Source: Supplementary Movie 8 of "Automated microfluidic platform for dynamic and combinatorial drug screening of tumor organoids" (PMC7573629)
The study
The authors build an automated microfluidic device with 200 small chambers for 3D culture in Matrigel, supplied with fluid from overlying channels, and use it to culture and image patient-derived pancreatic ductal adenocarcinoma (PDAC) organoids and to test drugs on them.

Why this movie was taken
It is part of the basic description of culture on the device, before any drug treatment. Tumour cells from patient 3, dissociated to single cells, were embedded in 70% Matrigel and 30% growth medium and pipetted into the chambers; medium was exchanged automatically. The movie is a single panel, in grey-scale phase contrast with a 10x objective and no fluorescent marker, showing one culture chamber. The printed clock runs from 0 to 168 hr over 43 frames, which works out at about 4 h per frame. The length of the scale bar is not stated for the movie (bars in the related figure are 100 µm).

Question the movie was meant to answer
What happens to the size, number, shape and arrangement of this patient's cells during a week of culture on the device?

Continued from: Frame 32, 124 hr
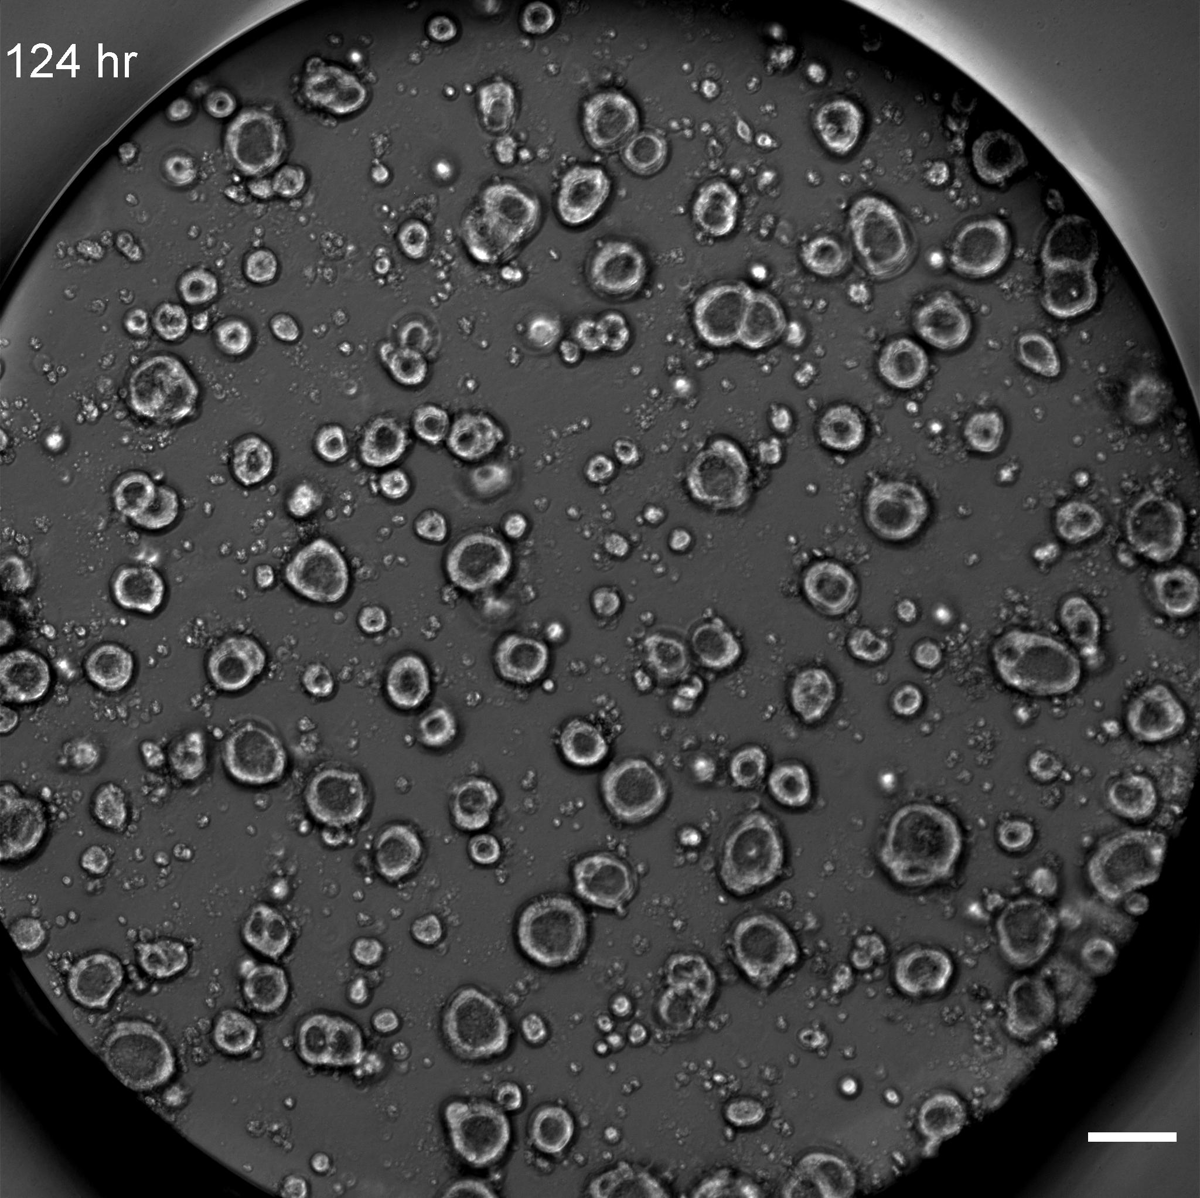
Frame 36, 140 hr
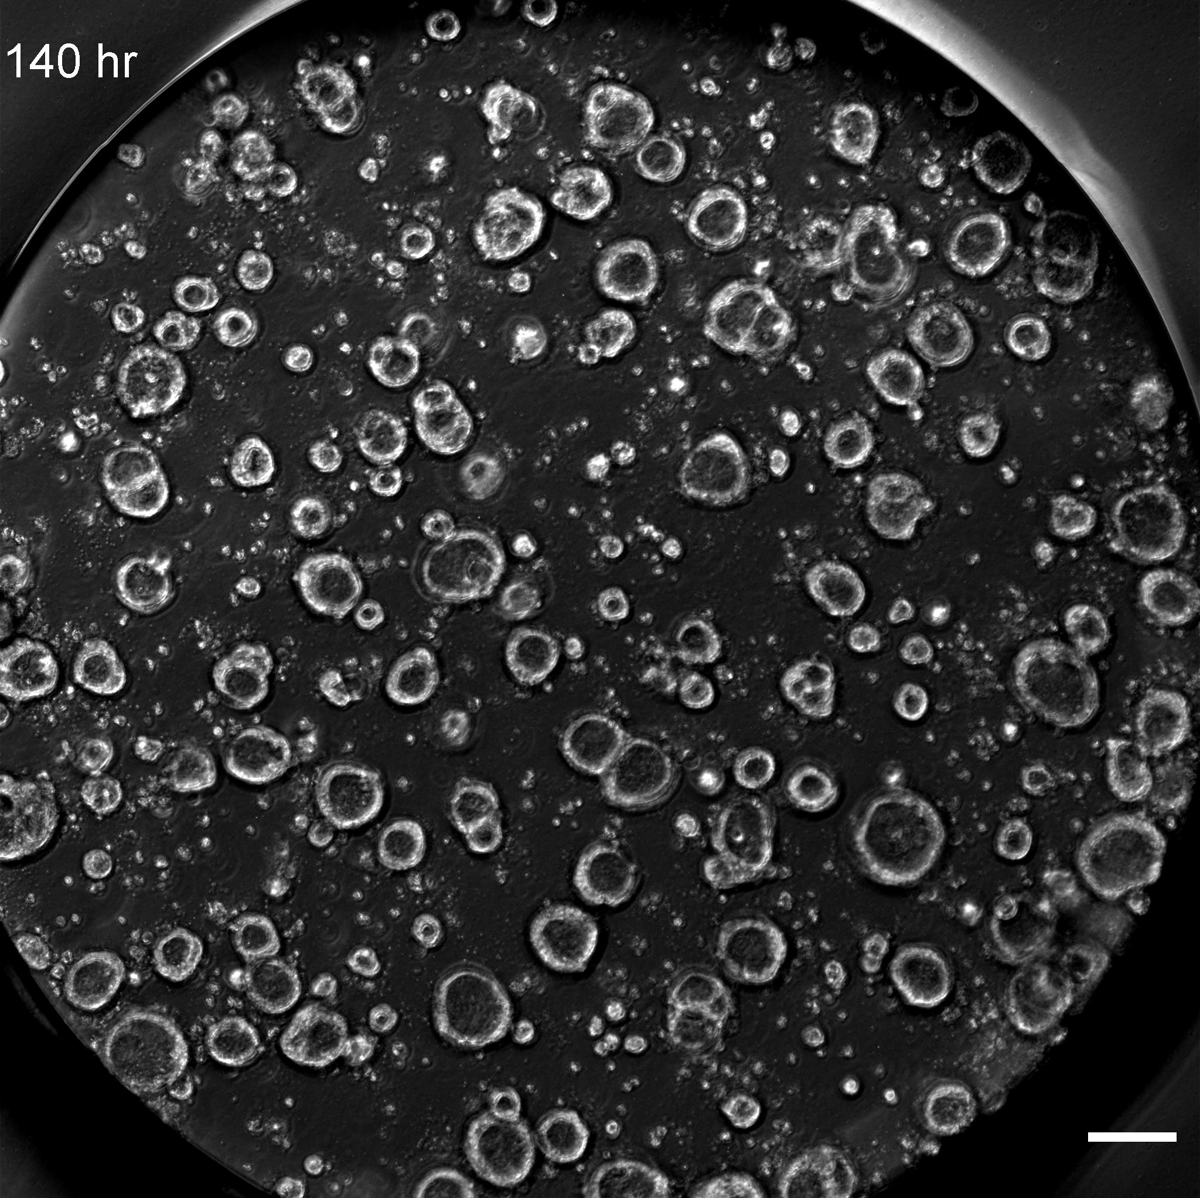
Many organoids are now swelling without joining anything, while others lose their open form. Five rings that stay apart from other organoids, or only touch them, widen by about 7–27% over these 16 hours. One left of centre becomes a thinner-walled sphere although its neighbours remain visible, fitting fluid accumulation and stretching, with division probably adding shell cells.

Smooth shells are not a stable endpoint. In the upper left, a broad ring with attached neighbours loses about a quarter of its diameter between 132 and 140 hr and becomes a dense, granular clump, as expected if it leaked fluid and contracted. The formerly twin-centred organoid right of centre, which had only just cleared its partition, behaves differently: from 132 hr it fills in and turns notched without getting smaller. Its wall cells may have piled into the cavity or died.

Elsewhere fusion advances: the two overlapping left-hand rings share a capsule by 132 hr and keep their partition, and two members of the left-centre chain form another two-chambered body. The large lower-right organoid loses its remaining partition and rounds out, and the lower-left capsule becomes one angular ring.

The speckle between organoids stands out more at 140 hr mainly because contrast changes, so it does not show a burst of death.

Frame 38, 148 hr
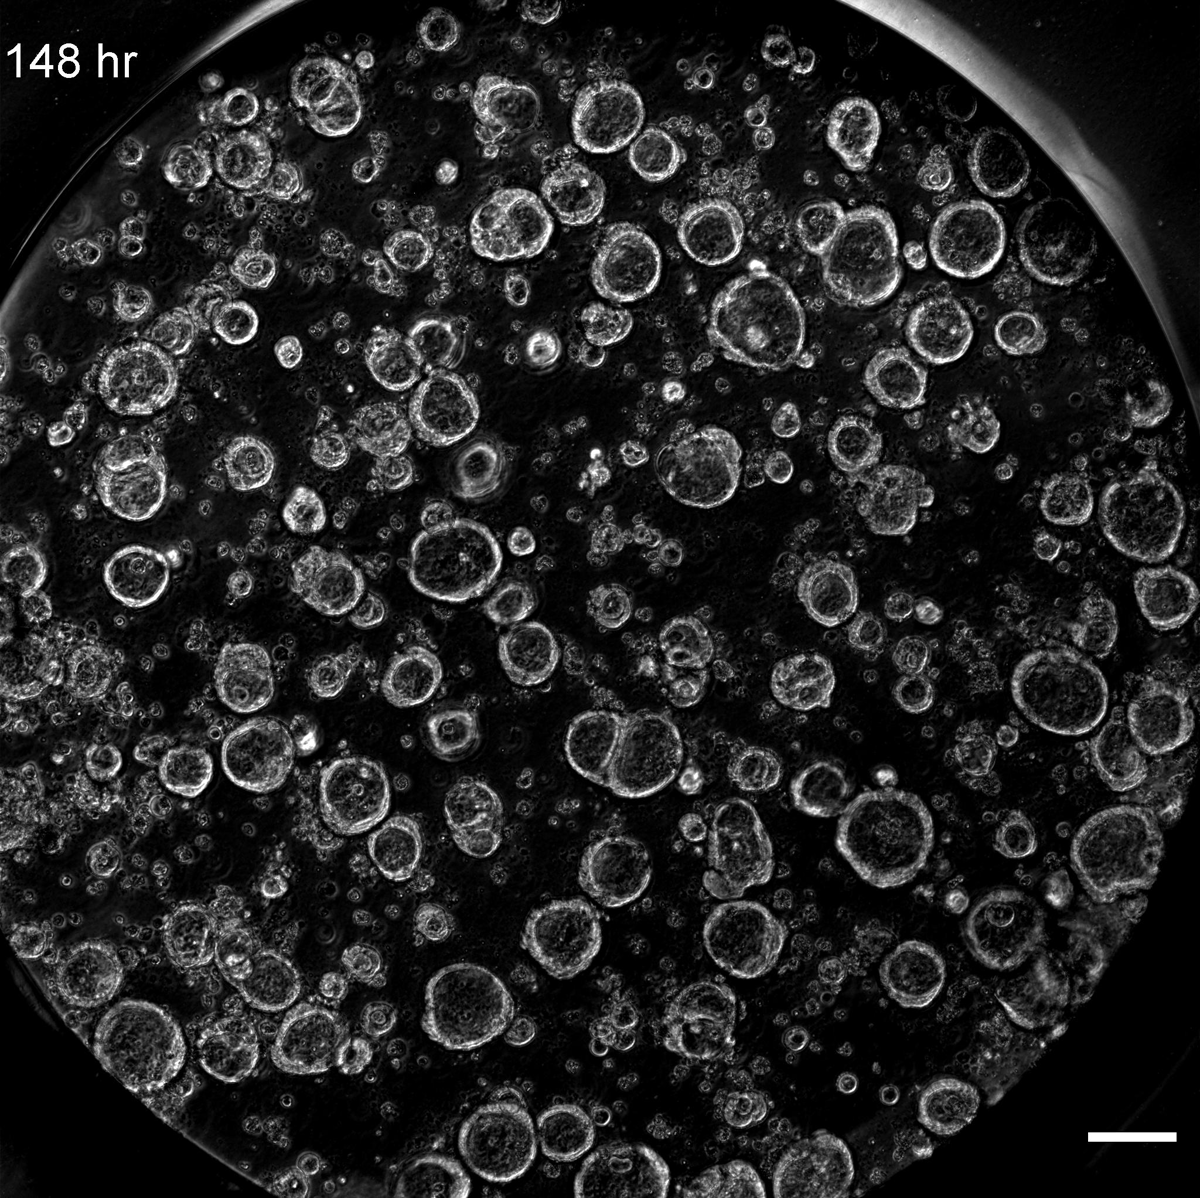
Partitions keep clearing in some organoids while others lose their crisp rims. In the upper half right of centre, a twin-chambered organoid becomes one broad ring by 148 hr, with a bright mass inside that was already visible at 144 hr. This mass may be partition cells shed into the lumen rather than absorbed by the shell, although something lying above or below the organoid could look the same. The two-chambered body left of centre also opens into one ring, and the pair at the upper right wall appears to do so. The large pair below centre presses into a flatter, straighter wall but keeps it, as does the left-hand capsule.

At the left wall, several rimmed organoids look loose and granular from 144 hr. Fine texture sharpens throughout the chamber in that same frame, which points to a shift in focus, and rounded outlines can still be made out there, so lost adhesion or death is possible but not shown. The notched body right of centre also becomes ragged.

The upper-left clump widens again and shows rimmed rings, so its contraction was reversible, as expected if a leaking shell reseals and refills. Small cells look newly granular everywhere because focus and contrast changed.

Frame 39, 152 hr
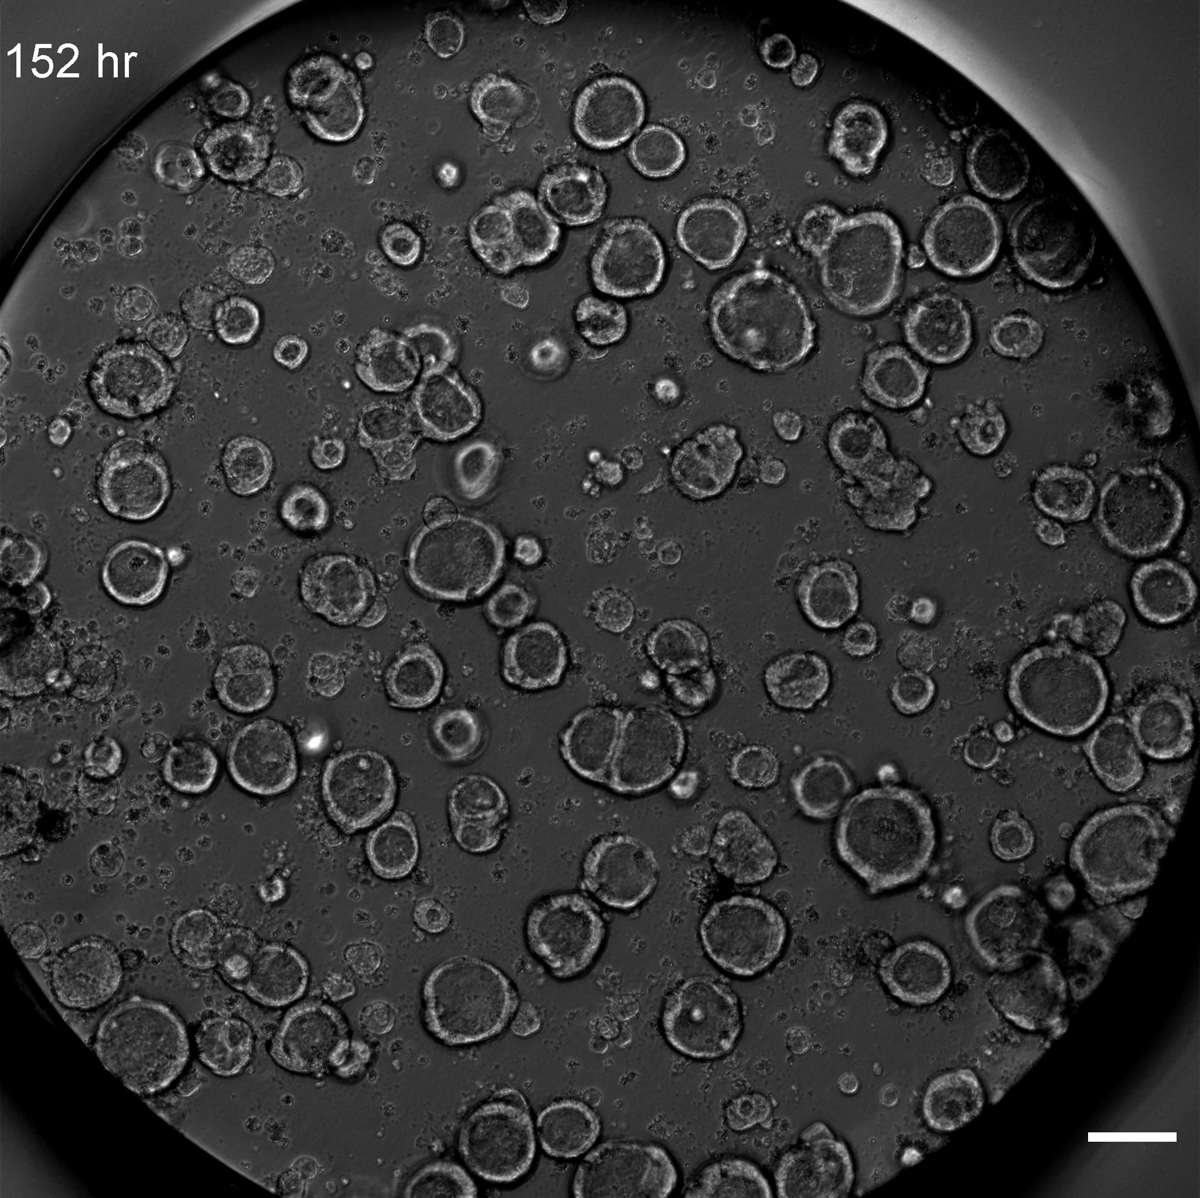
Established shells keep remodelling, and neighbouring organoids take opposite paths. Near the lower wall, right of centre, the two-chambered body that formed by 124 hr opens within 4 hours into one round ring with a bright particle inside. Its partition lasted about a day and then cleared quickly, probably as fluid pressure pulled its junctions apart; the particle may be partition cells left in the lumen. In the left-hand capsule one chamber now dominates and the other is a thin cap, which suggests the partition is shifting or the chambers overlap in depth. The large pair below centre keeps its straight wall.

By contrast, a broad organoid near the centre becomes lobed and about a fifth narrower, and an elongated one below it becomes a compact, rough mass. Both probably lost luminal fluid or contracted, with death possible. The notched body right of centre stays ragged, and a neighbouring ring now presses against it so that the two look like one two-part body.

At the left wall, rounded granular outlines persist within the loose material, so those organoids have not wholly come apart. The small cells look sparser mainly because contrast changed, which does not show clearance.

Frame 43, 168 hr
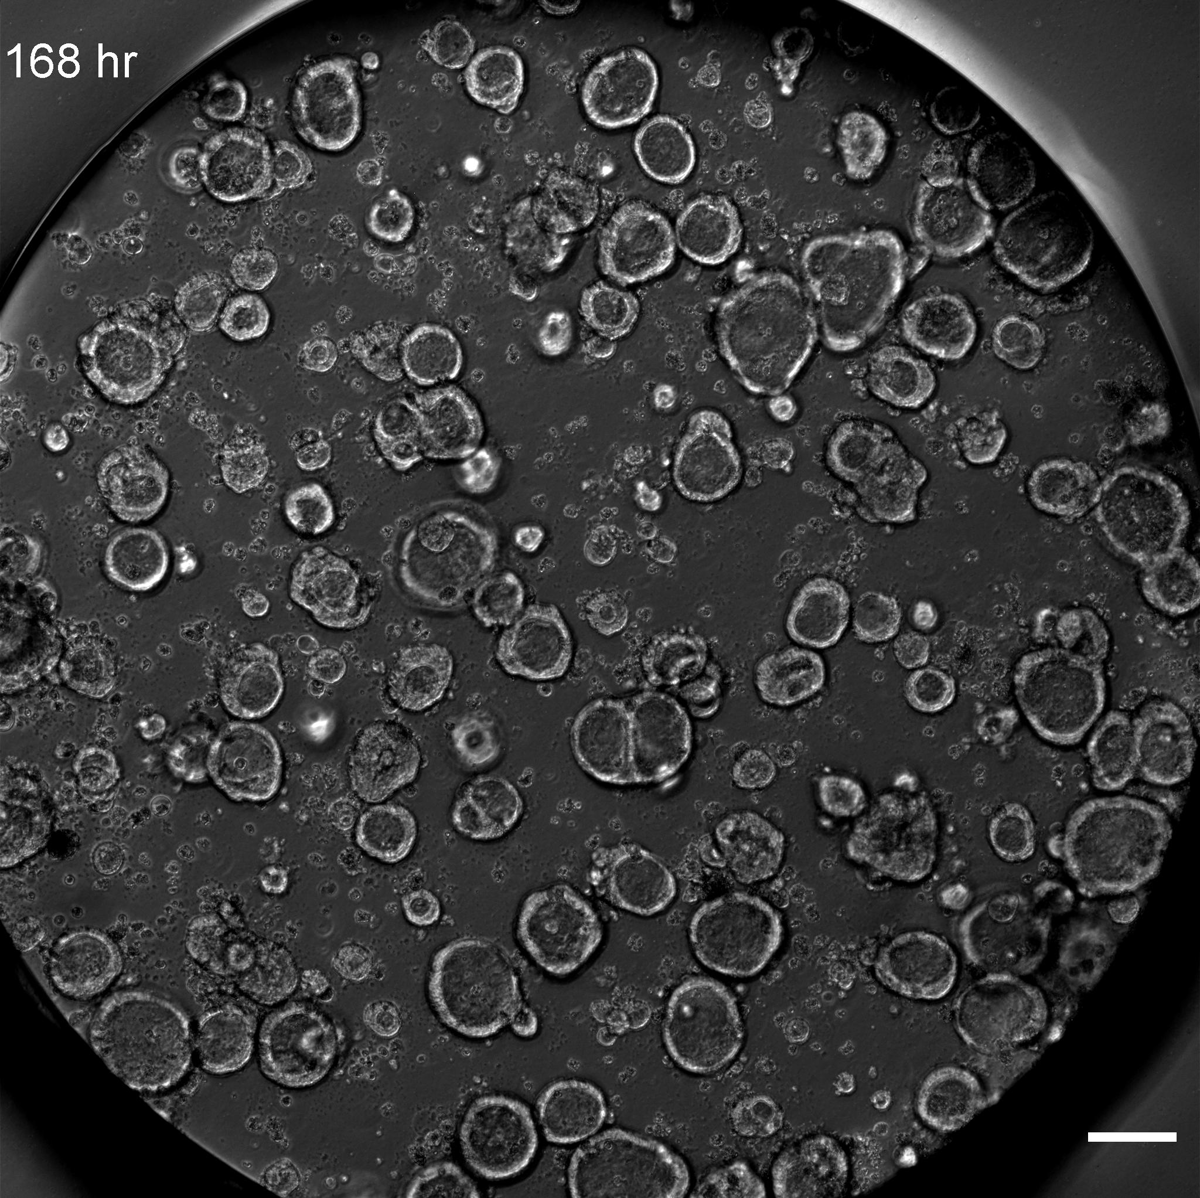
The culture ends the week still in turnover, with organoids fusing, swelling and recovering while others collapse. At the upper right, a large shell absorbs its attached small ring over about 12 hours into one broad, heart-shaped outline, while its neighbour stretches into an egg and presses against it. The body near the centre that had become narrower and lobed reopens as a ring with a small cap, so that collapse was reversible, as expected if a leaking shell reseals and refills. The upper-left ring also keeps widening after its earlier contraction. The notched body and the ring joined to it regain a smoother edge.

Above centre, a multichambered organoid and its neighbour turn granular over 12 hours. The large tailed ring at the lower right darkens inside, narrows by about 15% and then fills into a ragged clump. Adjacent rings stay sharp, which favours luminal leakage, contraction or death over focus. The pair below centre still keeps its wall.

Over the week, many single cells have become far fewer, larger, mostly ring-like organoids. Contact and fusion account for the falling number and the first clusters; later size also comes from solitary shells swelling, probably with division, since several widened steadily without a visible partner. Many small cells were never incorporated.

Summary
Single PDAC cells probably grip Matrigel through integrins, move short distances, adhere through cadherins and contract actomyosin to round up. At 0 hr, well over a thousand cells were rounded and mostly separate, and few changed by 8 hr. By 28–48 hr, neighbours had gathered into fewer, larger, often irregular bodies, some touching pairs fusing within 4 hours. A few clusters looked ring-like from about 28 hr, and from about 68–88 hr many did, probably epithelial shells around fluid-filled lumens. Two processes then enlarged them. Organoids met and fused, outer surfaces typically closing first and some partitions clearing many hours later (88–152 hr). Solitary shells also widened steadily, several more than doubling in diameter between 72 and 152 hr with no visible partner, which points to luminal swelling plus division. Shape remained reversible: some shells contracted and then reopened. By 168 hr, far fewer but much larger ring-like organoids crowded the chamber, alongside ragged clumps and many small unincorporated cells or remnants. Molecular mechanisms are inferred from other epithelia; phase contrast showed only shape, contact and movement.

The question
The movie answers this partly: clearly for direction, less for cause. Distinct bright bodies fall from about 1,500 at 0 hr to 700 at 28 hr and 500 at 40 hr, with changing contrast making these approximate, while organoids enlarge progressively (48, 88, 116, 168 hr). Shape changes from round single cells to irregular clusters by 48 hr, widespread rings by 88 hr, and large rings, multichambered bodies and ragged masses by 168 hr. Arrangement changes from dispersed cells to widely spaced organoids, then touching chains and pairs. Fusion is directly visible between consecutive frames, such as 28–40 and 88–92 hr, and so is growth without fusion, such as 124–140 hr. Division, death and lumen formation are not resolved; focus shifts at 116 and 144 hr limit sizing and any reading of granular texture as death. One chamber cannot show how typical this is.

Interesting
1. Some organoids grow a great deal without fusing. Four solitary rings widened 2.2–2.7-fold in diameter between 72 and 152 hr. In the best-resolved one the visible shell thinned only slightly as its radius doubled, so its volume probably rose several-fold if it is a sphere. Swelling alone would stretch the wall, so division or cell growth probably adds tissue (moderately sure; phase-contrast rims are not true wall thickness). Nuclear-reporter counts and confocal volumes, with proliferation blocked, would test it.

2. Fused organoids keep internal walls for very different times. The twin-centred body cleared its wall about a day after its outline smoothed, then filled in and became notched by 140 hr; another pair opened within 4 hours after about a day; the pair below centre still has a straight wall at 168 hr. In cultured pancreatic spheres luminal pressure drives lumen fusion (PMC12238380), so balanced pressures or a trapped basement-membrane layer could delay it (sure of the delay, unsure of the cause). Laminin and ZO-1 staining, or puncturing one chamber, would test it.

3. Some rings contract and reopen. The upper-left ring lost about a quarter of its diameter by 140 hr and was wider than before by 168 hr; one near the centre narrowed by a fifth within 4 hours and then reopened, while others end ragged. Leakage and resealing could explain recovery (moderate confidence), death the failures (low confidence). Faster confocal imaging with a luminal dye and a death marker would distinguish them.

